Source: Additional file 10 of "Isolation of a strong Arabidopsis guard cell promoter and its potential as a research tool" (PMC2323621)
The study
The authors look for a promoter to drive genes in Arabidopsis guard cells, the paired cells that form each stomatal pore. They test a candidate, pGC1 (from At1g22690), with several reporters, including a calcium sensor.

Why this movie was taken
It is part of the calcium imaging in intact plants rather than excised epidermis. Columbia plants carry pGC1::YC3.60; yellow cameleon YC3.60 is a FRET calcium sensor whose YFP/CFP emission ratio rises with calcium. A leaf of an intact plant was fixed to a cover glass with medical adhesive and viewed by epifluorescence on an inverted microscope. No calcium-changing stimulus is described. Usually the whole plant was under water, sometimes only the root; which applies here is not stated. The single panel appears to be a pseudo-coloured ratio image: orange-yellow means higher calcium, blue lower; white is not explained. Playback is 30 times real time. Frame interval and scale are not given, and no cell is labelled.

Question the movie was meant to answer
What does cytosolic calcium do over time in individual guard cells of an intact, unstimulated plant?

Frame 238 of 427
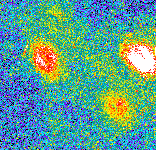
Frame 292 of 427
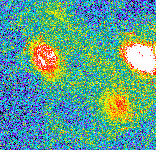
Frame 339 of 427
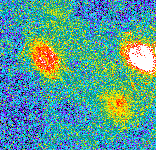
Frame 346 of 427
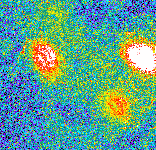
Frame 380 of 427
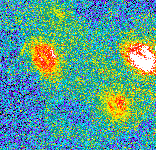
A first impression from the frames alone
Sister guard cells clear calcium in turn, one at a time, from a shared high state. Seen: both edge sisters sit at the probable top of the ratio scale. The sister nearer the boundary dips near 247 while its partner stays full. The partner then dips near 268-275, and more deeply at 313-318, while the first cell stays over 90% full. Known: plasmodesmata between sister guard cells degenerate as they mature (PMC9917297). Inference: each cell can tip its own balance between calcium entry and removal even while both share the same pore and surroundings. If these dips are real clearing episodes, the high state is an active oscillation cut off by the display and not a passive plateau.

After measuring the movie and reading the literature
Paired pore cells sometimes change calcium separately
In one leaf pore, three drops in calcium signal each occurred in one of the two paired guard cells while its partner stayed high, but other drops were shared, and the paper already plots this pore and says such pairs are often unsynchronised.

Each stoma is bounded by two sister guard cells. The first reader saw the sisters of the edge stoma leave a saturated high-calcium state one at a time. What cannot be tested comes first: CFP and YFP are not available separately, the movie is clipped, and nothing here measures calcium entry, removal or coupling. Mechanism is therefore untested.

The three named dips are real (3 of 3). The boundary-side cell falls to about 0.41 of its pixels at the top level near frame 246 while its partner stays at 1.00. The partner then falls near 272 and 316 while the first cell stays at about 0.87 to 1.00. Noise is about 0.04 and the other stomata do not dip in step. A wall line beside the stoma keeps its contrast during the dips, which speaks against a gross focus change.

The wider claim is weaker. Across the high phase only 5 of 10 troughs are one-sided; the others, around frames 150, 304 and 417, involve both sisters. In the dimmer fringe, 5 of 6 boundary-side troughs have a partner trough within 10 frames, though light spread may contribute. Alternation of troughs is significant only at the loosest threshold (11 of 11, P 0.002) and vanishes at stricter ones (P 0.12, 0.57, 0.67). The sisters share the early low phase and the rise (whole-movie correlation 0.89); from frame 135 their correlation is 0.13 to 0.29, no different from shifted traces.

The second movie agrees with a mixed picture. All three stomata show some sister-specific peaks, but only 5 of 15 peaks are solo, and two of three pairs are significantly correlated. Sisters are thus partly coordinated and partly out of step in the four stomata measured.

The paper already has this. Figure 5C arrows the same stoma and Figure 5D plots both cells unclipped. At about 3 s per frame (inferred), the dips match troughs near 13.1, 14.4 and 16.6 minutes, read by eye; in the second the partner is at a peak. The plot confirms that the plateau hides oscillation in this pair. The text states that sister transients were often not synchronised and cites this movie.

Independent regulation fits reports that plasmodesmata degenerate as guard cells mature, but remains inference. The observation is real, already reported, and of low further interest.

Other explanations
1) True turn-taking (about 6%). For: with the loosest dip threshold, troughs alternate 11 of 11 times (permutation P 0.002). Against: this depends on threshold: 7 of 9 (P 0.12), 4 of 7 (P 0.57), 2 of 5 (P 0.67); near-simultaneous dips count as alternations (149/153, 416/419); thresholds were not corrected for; and S11 sisters are positively related.
2) Focus tilt or movement (about 3%). For: stoma at the field edge, slow drift, small fringe fall in both cells at 246. Against: wall-line contrast steady, neighbours do not dip, opposite sisters dip in succession, and the published ratio trace has the same troughs. CFP and YFP opposition cannot be tested.
3) Clipping or noise makes the dips (about 1%). Clipping hides peaks but cannot make troughs; Fig. 5D shows them unclipped.

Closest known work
PMC2323621 (opened): same movie, stoma and two cells, asynchrony stated and plotted. Left as new: only the naming of three troughs and a threshold-dependent hint of alternation. PMC13150291 (opened): commentary on spontaneous guard cell oscillations, apoplastic calcium for generation, ER involved; no sister timing in passages read. PMC9917297 (opened): plasmodesmata seen between sister guard cells, degenerating by maturity; no calcium timing. PMC6771588 (opened): repetitive calcium rises after ABA; no sister synchrony passage found. PMC9120628 (opened): ABA-induced oscillations; no sister timing in passages read. PMC4507714 (opened): mentions spontaneous transients only.

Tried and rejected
Censored (Tobit) estimates failed when nearly all pixels were at ceiling, so peak heights are not used. Phase correlation underestimated drift; a centroid fit was used. My first report compared partner level at the exact trough frame and gave too little weight to shared events; the 5-frame window count replaces it. Fig. 5D was read by eye because figure files are not in the sandbox. Searches found no closer open paper.

